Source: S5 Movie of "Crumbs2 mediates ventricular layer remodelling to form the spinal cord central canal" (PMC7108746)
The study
The authors use mouse and chick embryos to study how the long lumen of the embryonic spinal cord is remodelled into the small central canal. They focus on the dorsal part, where the lumen shortens ("dorsal collapse", about E7 to E11 in chick), and on two cell types: radial glia at the dorsal midline, which reach from the lumen to the outer (pial) surface, and the neighbouring dorsal ventricular layer cells that line the lumen.

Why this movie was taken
In mouse slices, crowding and cells moving out of focus made individual cells hard to follow, so chick slices with few labelled cells were filmed. An E7 chick spinal cord was electroporated dorsally with membrane-GFP (green, outlines of electroporated cells only; 6 to 12 dorsal cells per slice), cut at 300 µm and cultured, with no other treatment. This is a single Z plane from the recording in S3 Movie, chosen to show endfeet and apical parts of cells. Dorsal is up. One panel, no labels or clock; frame interval and scale are not given. Related stills run to about 23 h.

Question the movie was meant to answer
How do the apical ends of the labelled midline glial cell and its neighbours behave, and how do their positions relate over time?

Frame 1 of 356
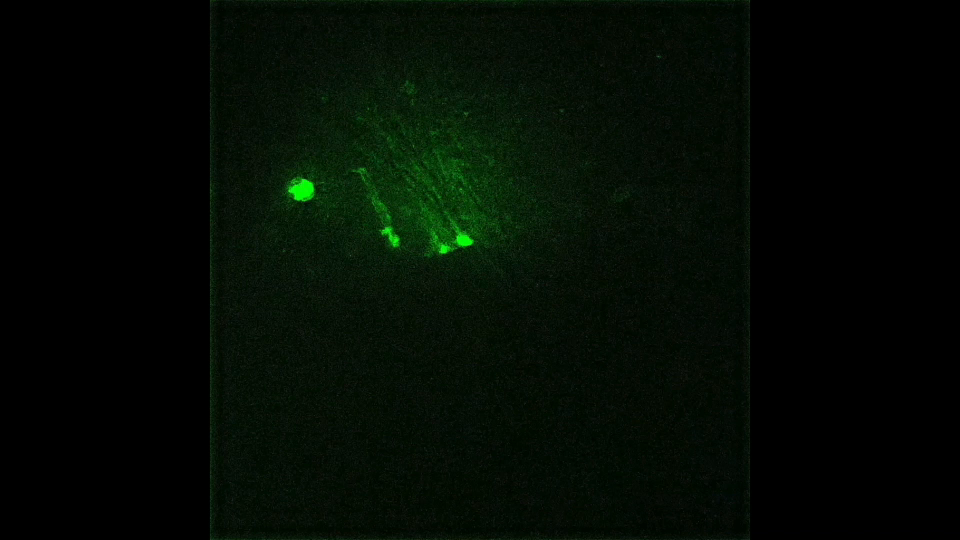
The dorsal spinal cord here is a pseudostratified epithelium around a fluid-filled lumen. Its cells are normally joined near the lumen by cadherin-based adherens junctions tied to actin, so each cell's apical end is held in place by its neighbours. Midline radial glia also send a long basal process to the pial surface, while the ventricular layer cells beside them line the lumen. During dorsal collapse the lumen shortens from its dorsal end, which requires these apical contacts to be rearranged or lost. The movie asks how the glial endfoot and its neighbours' apical ends move relative to each other.

At the start, the labelled cells still look polarised and aligned. Membrane-GFP marks several thin, roughly parallel processes running dorsally from compact, bright apical ends, which probably sit at the unlabelled lumen surface. Two of these ends lie close together, joined by a faint membrane bridge, and the larger carries a long slender process. Midline glia and pseudostratified ventricular layer cells can both have such a process, so shape alone does not say which this is. A third cell stands apart, with a lumpy tip at a similar level and only part of its process in this plane. A rounded, intensely labelled cell farther to the side lacks a visible process; it could be dividing, detached or dying.

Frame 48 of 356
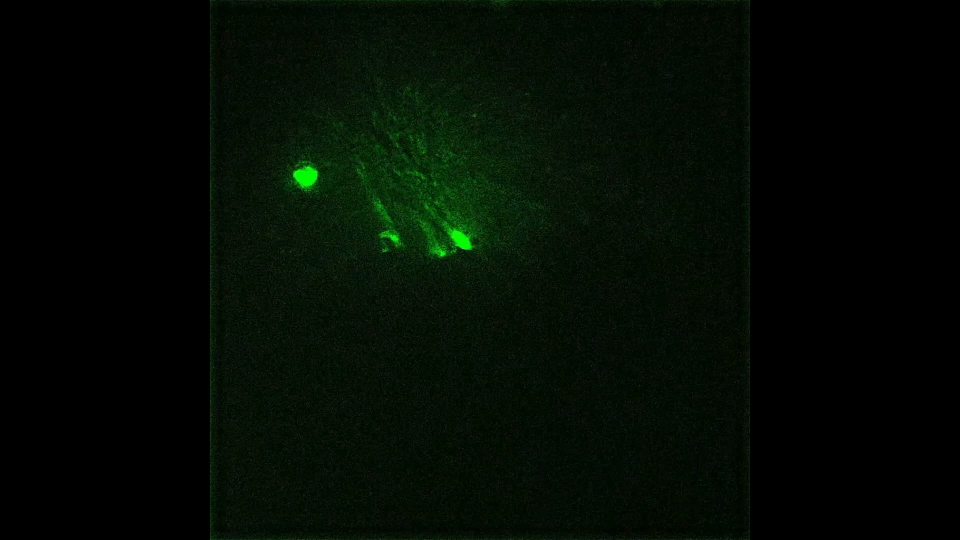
The apical ends keep their order while their membranes remodel, so at this stage the epithelium seems to remain anchored at the lumen. The two adjacent ends stay side by side throughout, with a thin line of membrane running between them for most of the interval. That fits a shared apical border under tension, although it could also be a fine protrusion, and membrane-GFP cannot show the junctions themselves. The larger end swells and lengthens along its own process, so membrane or cytoplasm is probably gathering there. The cell body is not arriving: the Z-projection of this recording (S3 Movie) shows it staying far dorsal.

The separate cell is livelier: just above its tip it repeatedly extends and withdraws a short lateral protrusion, pointing away from the pair, which now curls into a hook. Chick neuroepithelial endfeet are known to send out such actin-dependent sub-apical protrusions to contact non-neighbouring cells (PMC8995095), so probing is a likely reading, but the tip has not clearly advanced or left its level. The rounded cell has neither divided nor fragmented over this interval, which makes mitosis less likely if the frames are several minutes apart.

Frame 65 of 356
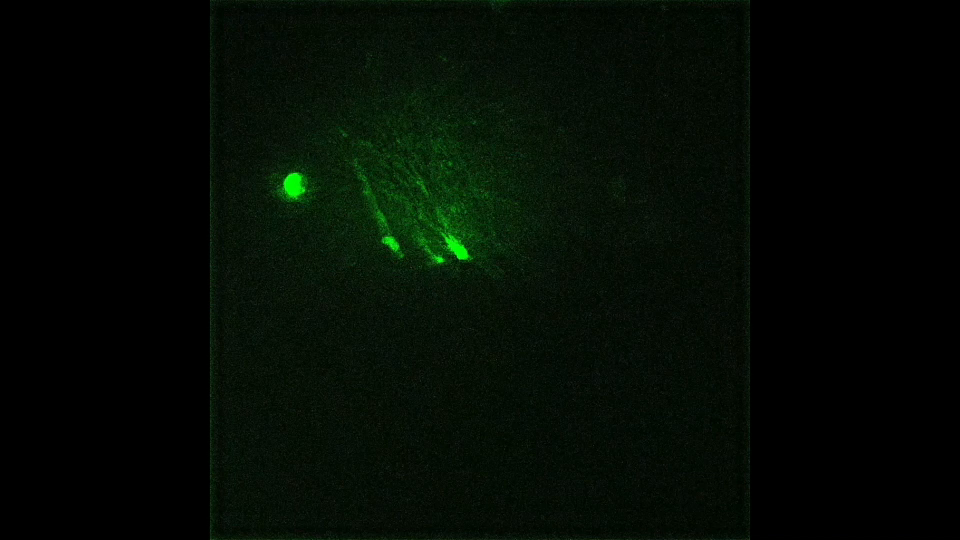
The separate cell withdraws its side protrusion while keeping its reach toward the lumen, so its earlier probing has not led to detachment. The hook shortens and folds into a compact swelling by the current frame, probably through local actin disassembly or contraction. A thin extension continues past this swelling to about the level of the paired ends, and more of the cell's long dorsal process is now in view, perhaps partly through a change in focus.

The paired ends stay in order and close together. The membrane bridge is intermittent and hard to see now, which could mean loosening or only a shift out of plane. The larger cell also shows faint fine strands beyond its end, on the side away from its partner, possibly filopodia contacting unlabelled neighbours. All three ends shift slightly ventrally together, so tissue drift is likelier than individual migration. The rounded cell moves farther from them and remains undivided.

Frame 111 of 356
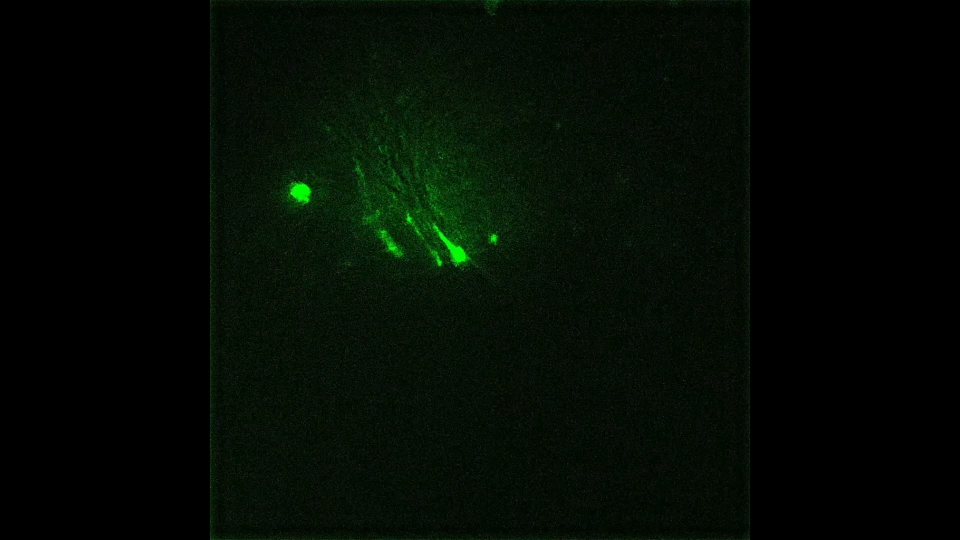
The apical ends stay anchored in their original order while their shapes are rebuilt, so remodelling has not yet led to neighbour exchange or detachment. The larger end changes from a ragged wedge into a compact bulb on a thinner, smooth process, a typical endfoot outline. Membrane and cytoplasm have probably gathered at its tip, though the plane shows no nucleus. Its fine strands persist on the side away from its partner, suggesting a lasting contact or anchor there rather than brief probing.

Its partner changes the other way, with its splayed foot narrowing to a small tip on a slender process. This could be apical constriction, but a focus shift may contribute. The separate cell keeps its tip in place while its swelling reshapes and a faint side patch appears above it, possibly renewed probing.

A small labelled spot emerges beyond the larger end, perhaps another cell's process or a fragment. The rounded cell drifts back, so its earlier departure was not sustained; its smaller, rougher outline makes degeneration somewhat likelier.

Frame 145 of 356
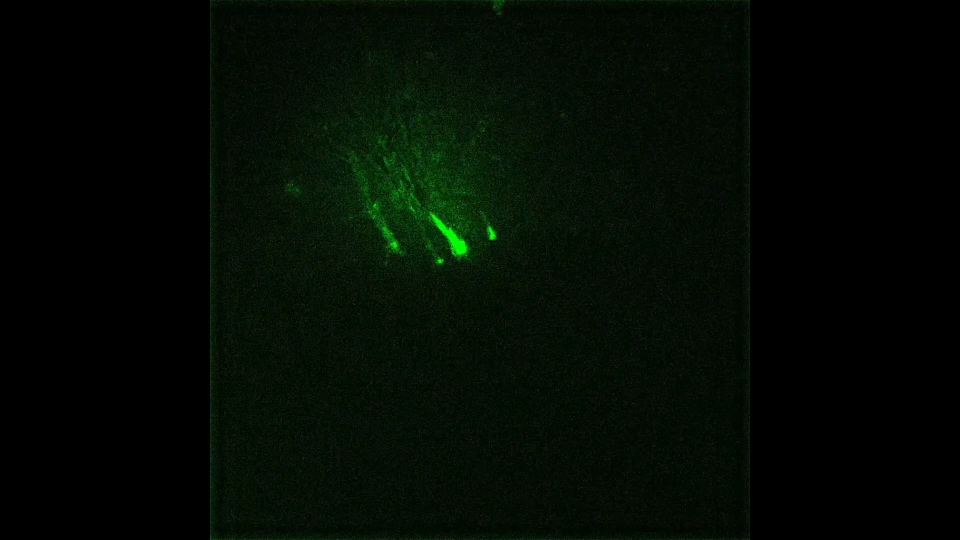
The apical ends keep their order and spacing, so the labelled cells still seem anchored at the lumen while each reshapes its own membrane. The larger cell's endfoot turns from a bulb on a thin stalk into a thicker club, as if cytoplasm or membrane is filling the process just above the tip. Its fine strands fade from view midway, which weakens my earlier suggestion of a lasting contact, though they may have left the plane. Its partner now holds only a tiny bright tip on a faint process, consistent with a narrow apical attachment.

The separate cell briefly sends out a forked protrusion at its tip and withdraws it, and a fainter one appears later, so probing continues without the cell advancing. The small spot beyond the larger end now shows a slender dorsal process, making it probably a fourth cell's apical end rather than a fragment.

The rounded cell fades steadily while the endfeet stay bright, so it is leaving the plane or degenerating rather than bleaching.

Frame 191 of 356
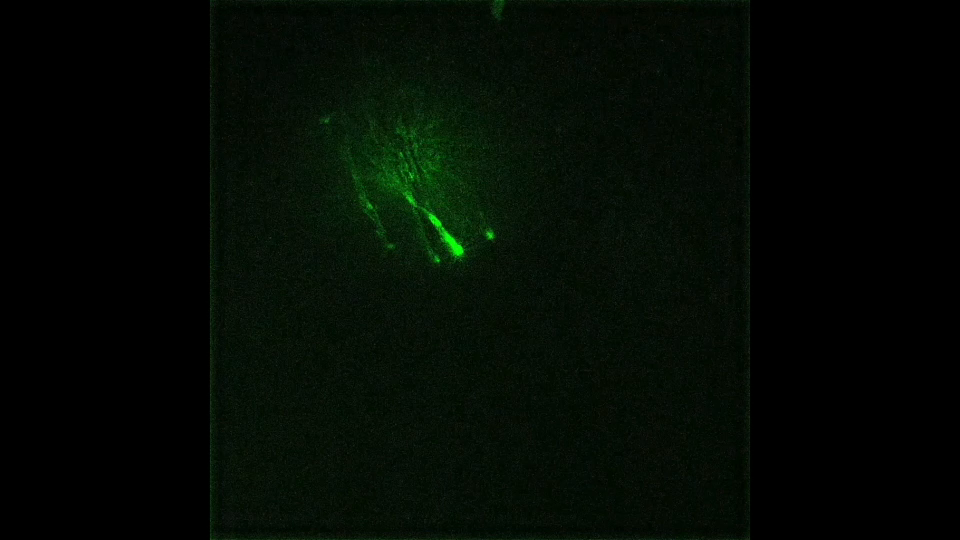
The apical ends still hold their order and nearly the same spacing, so the lumen-side attachments seem to persist while the cells reshape above them. The larger cell's endfoot slims from a club into a narrow taper while its tip stays bright and in place, so membrane or cytoplasm has probably moved up the process or out of plane. A bright stretch farther dorsally lies where the larger cell's process and its partner's converge. It follows the partner's process for most of the interval, so the partner has probably thickened there.

Short fine spikes come and go around the larger endfoot, and a very faint strand now points toward the fourth cell's tip. Their return suggests recurrent filopodial contact, so their earlier fading did not mark a permanent loss. The partner keeps its tiny tip, with more of its slender process in view.

The separate cell throws out another forked side protrusion, then withdraws it. Its lower process thins to a faint tip, leaving a modest swelling higher up. Contents may be shifting basally, or the apical part may be leaving the plane; detachment is not shown. The rounded cell disappears from view. It is lost from the Z-projection of the recording too, so it probably degenerated or left the imaged depth rather than just this plane.

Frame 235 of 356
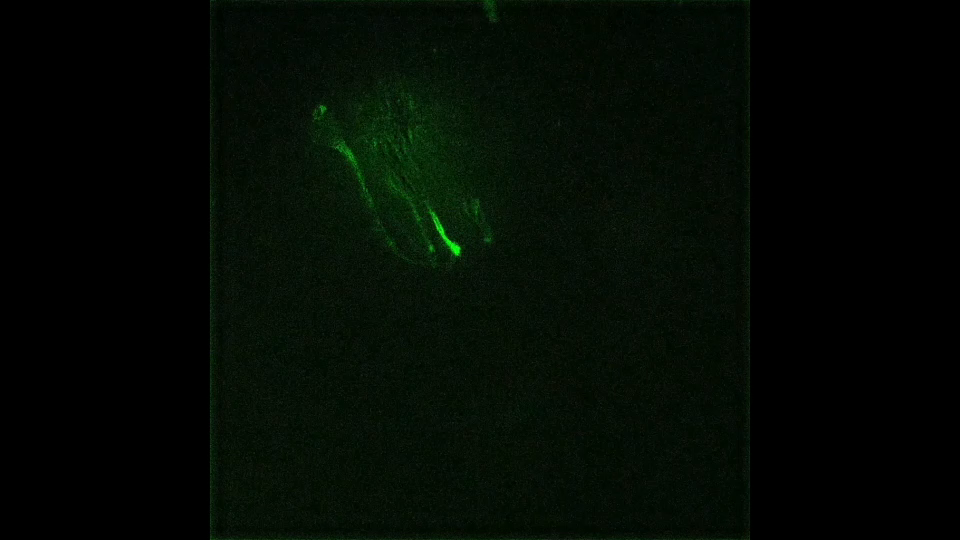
The separate cell now appears to reach toward the larger endfoot instead of only probing away from it. Its process becomes a smoother, continuous strand, and late in the interval a very faint membrane thread arcs from its tip along the presumed lumen side, beneath the partner and toward the larger endfoot. This is probably an actin-based apical protrusion, although another process entering the plane could look the same. The cell's main tip has meanwhile moved slightly dorsally and away from the pair, so such a thread may be keeping its contact with the lumen side; slice rotation could also contribute to the shift.

The larger cell's endfoot drains from a thick taper into a narrow stalk with a small bulb, suggesting that cytoplasm moved dorsally or out of plane while the apical attachment persisted. The partner's tip stays beside it, but ends fainter and slightly more dorsal, too small a shift to call release. The fourth cell gains a side patch above its dimming tip, perhaps its own protrusion or a neighbour. A small, rounded labelled structure brightens beyond the separate cell's flared dorsal end. It lies where the Z-projection places the dorsal edge of that cell's body, so it is probably part of the same cell.

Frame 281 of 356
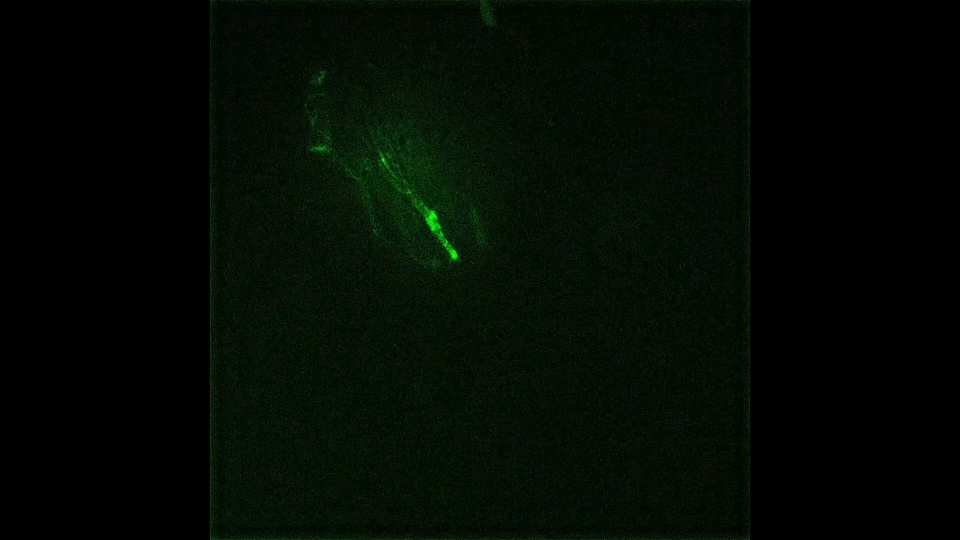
The partner cell is losing its apical hold while the neighbouring larger endfoot stays put. Its tip begins almost level with that endfoot and withdraws dorsally to roughly halfway up the endfoot's bright lower process. A thin strand then reaches back to the lumen side for two time points, possibly a last tether, and the tip is no longer distinct by the end. The small dorsal shift I discounted was probably the start of release. The Z-projection shows the same withdrawal, and a cell body that probably belongs to the partner moves dorsally, so a focus change alone is unlikely. Chick newborn neurons detach when actomyosin constricts the apical end after N-cadherin declines (PMC5653239), but membrane-GFP reports neither.

A faint patch stays at the lumen side just beneath where the partner's tip had been. The separate cell's fine thread repeatedly arcs to it, most clearly just before the end. The patch could be the thread's tip or apical membrane shed by the partner; if the thread is real contact, this cell now spans the vacated space. The larger cell thickens where the retracting partner passes, and ends with a compact swelling above its steady tip. The separate cell's process leads dorsally into a hollow membrane outline, its cell body. The fourth cell's side patch brightens, then fades.

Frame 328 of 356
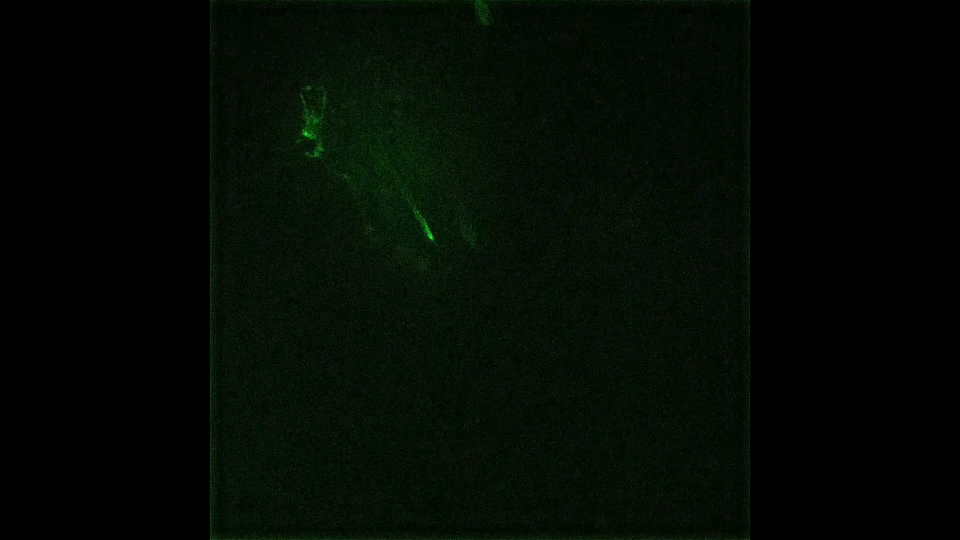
The larger endfoot, until now the steadiest labelled apical end, is gradually shifting dorsally, so its hold at the original level may be weakening or the apical surface around it may be moving. Its tip starts slightly ventral to the fourth cell's tip and finishes slightly dorsal to it. Shared sideways drift explains part of the displacement, but not this change in relative height. The endfoot also leaves behind the faint lumen-side patch that had lain close to it. Retraction would fit delayed detachment after the partner's loss, but tilting or local slice deformation remains possible.

The same cell is also sending out a new process. A compact bright tip appears between it and the separate cell, drops ventrally, then leaves the plane. The Z-projection shows this tip joined to the larger cell's body, then swinging dorsally as its stalk lengthens. Such outgrowth while the endfoot yields would suit a differentiating neuron better than a midline glial cell, though no fate marker is shown.

The endfoot's swelling smooths into a narrow tube, then a short taper, perhaps as cytoplasm redistributes. The separate cell's lower process is reduced to faint traces, while its cell body gains a ragged, spiky lower edge. This suggests active membrane remodelling, with its apical release still unproven.

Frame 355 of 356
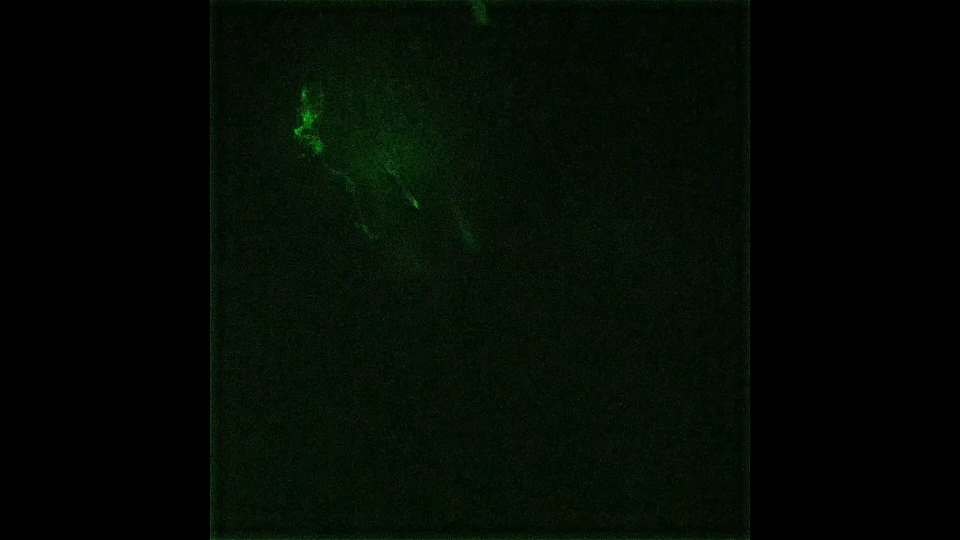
The larger cell's endfoot is now withdrawing dorsally from its neighbours, which strengthens the case for loss of apical hold and makes whole-slice drift an unlikely cause. Its tip moves little at first, then climbs faster late in the interval, while the fourth cell's tip stays at its level. About two-thirds of the rise since frame 281 happens here. Before the fast climb, the endfoot rounds into a bulb below a narrow stalk, with a brighter swelling above that matches the lower end of the cell body in the Z-projection. It then slims and shortens, as expected if the endfoot is drawn toward the cell body by actomyosin contraction after junctions weaken. The final dimming suggests some movement out of plane, but the tip rises in the projection too; membrane-GFP cannot show junction loss.

The separate cell's faint lower process can again be followed to a tip near its former level, so the suspected release there was probably a focus effect. The withdrawing tip thus ends dorsal to both remaining neighbours. Midline glia normally stretch while keeping contact with the canal (PMC8395932), so the withdrawing cell is more likely a delaminating ventricular layer cell, and the separate cell, which keeps its reach, a better glial candidate. Neither identity is marked. The separate cell's body briefly forms a loop at its lower edge, then crumples, showing continued membrane remodelling.

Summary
The chick dorsal spinal cord at this stage is an epithelium whose cells are held at the lumen by apical junctions. Dorsal collapse requires those contacts to be rearranged or lost. No frame interval is given, so times are frame numbers; each time point fills three or four frames. From frame 1 to about 235, the labelled apical ends kept their order and nearly their level, while their membranes remodelled. The largest, brightest endfoot changed from wedge to bulb, club, taper and stalk. The separate cell extended and withdrew side protrusions, and a fourth tip became recognisable by frame 145. Between frames 235 and 281, the partner beside the bright endfoot withdrew dorsally and was lost from view, while a fine thread from the separate cell repeatedly arced to a faint patch beneath the vacated place. From about frame 290 the bright cell put out a new process from its cell body, and after about frame 300 its endfoot moved dorsally, faster late on, ending well dorsal to the fourth tip at frame 355. The separate cell's faint process stayed near its former level. This sequence fits long anchorage followed by apical release, probably through junction loss and actomyosin contraction, neither of which was imaged.

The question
The movie answers this partly. Adjacent apical ends stay side by side for most of the recording (frames 1, 65, 191), with an intermittent membrane bridge early on. Their relationship then breaks down: the partner withdraws first (frames 235–281), and the bright endfoot follows (about 300–355). Its withdrawal relative to the fourth tip, which stays at its level, argues against whole-slice drift. The Z-projection of the same recording (S3 Movie) shows both withdrawals, so focus alone does not explain them. No neighbour exchange was seen. Which cell is the midline glia is not marked. The bright cell is more likely a delaminating ventricular layer cell, because it lets go and grows a new process. The separate cell, which keeps reaching toward the lumen and may extend beneath its releasing neighbour, is a better glial candidate. Junctions and the lumen surface are unlabelled.

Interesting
1. Lateral probing: the separate cell repeatedly extended side protrusions (frames 1–191), and a faint thread later arced toward the bright endfoot (frames 228–281). Chick neuroepithelial endfeet make actin-dependent lateral protrusions that touch non-neighbouring cells and are withdrawn before newborn neurons delaminate (PMC8995095). A cell that keeps its place may use them to hold or regain contact as neighbours leave. I am confident of the protrusions but not of the thread's owner, and the patch at its end could be membrane shed by the partner. Two-colour mosaic labelling with full Z stacks, plus local actin inhibition, would test this.

2. Shifting swellings: the bright endfoot thickened and thinned repeatedly before withdrawing, as if cytoplasm moved along the process. The projection places the cell body well dorsal during the early swellings, so contractile pulses or membrane flow are likelier than arrival of the nucleus. The shape changes are clear; the cause is a guess. Nuclear and myosin reporters, with myosin inhibition, would distinguish them.

3. Sequential release: the bright endfoot withdrew only after its partner did. Cells beside the dorsal midline are reported to lose apical polarity proteins and delaminate stepwise (PMC8395932), and this order fits that. Losing one neighbour might weaken the next cell's attachment, or both might respond to a shared signal. Confidence in a causal link is low, with one pair in one slice. Ablating one apical end while imaging N-cadherin and ZO-1 in many pairs would test this.

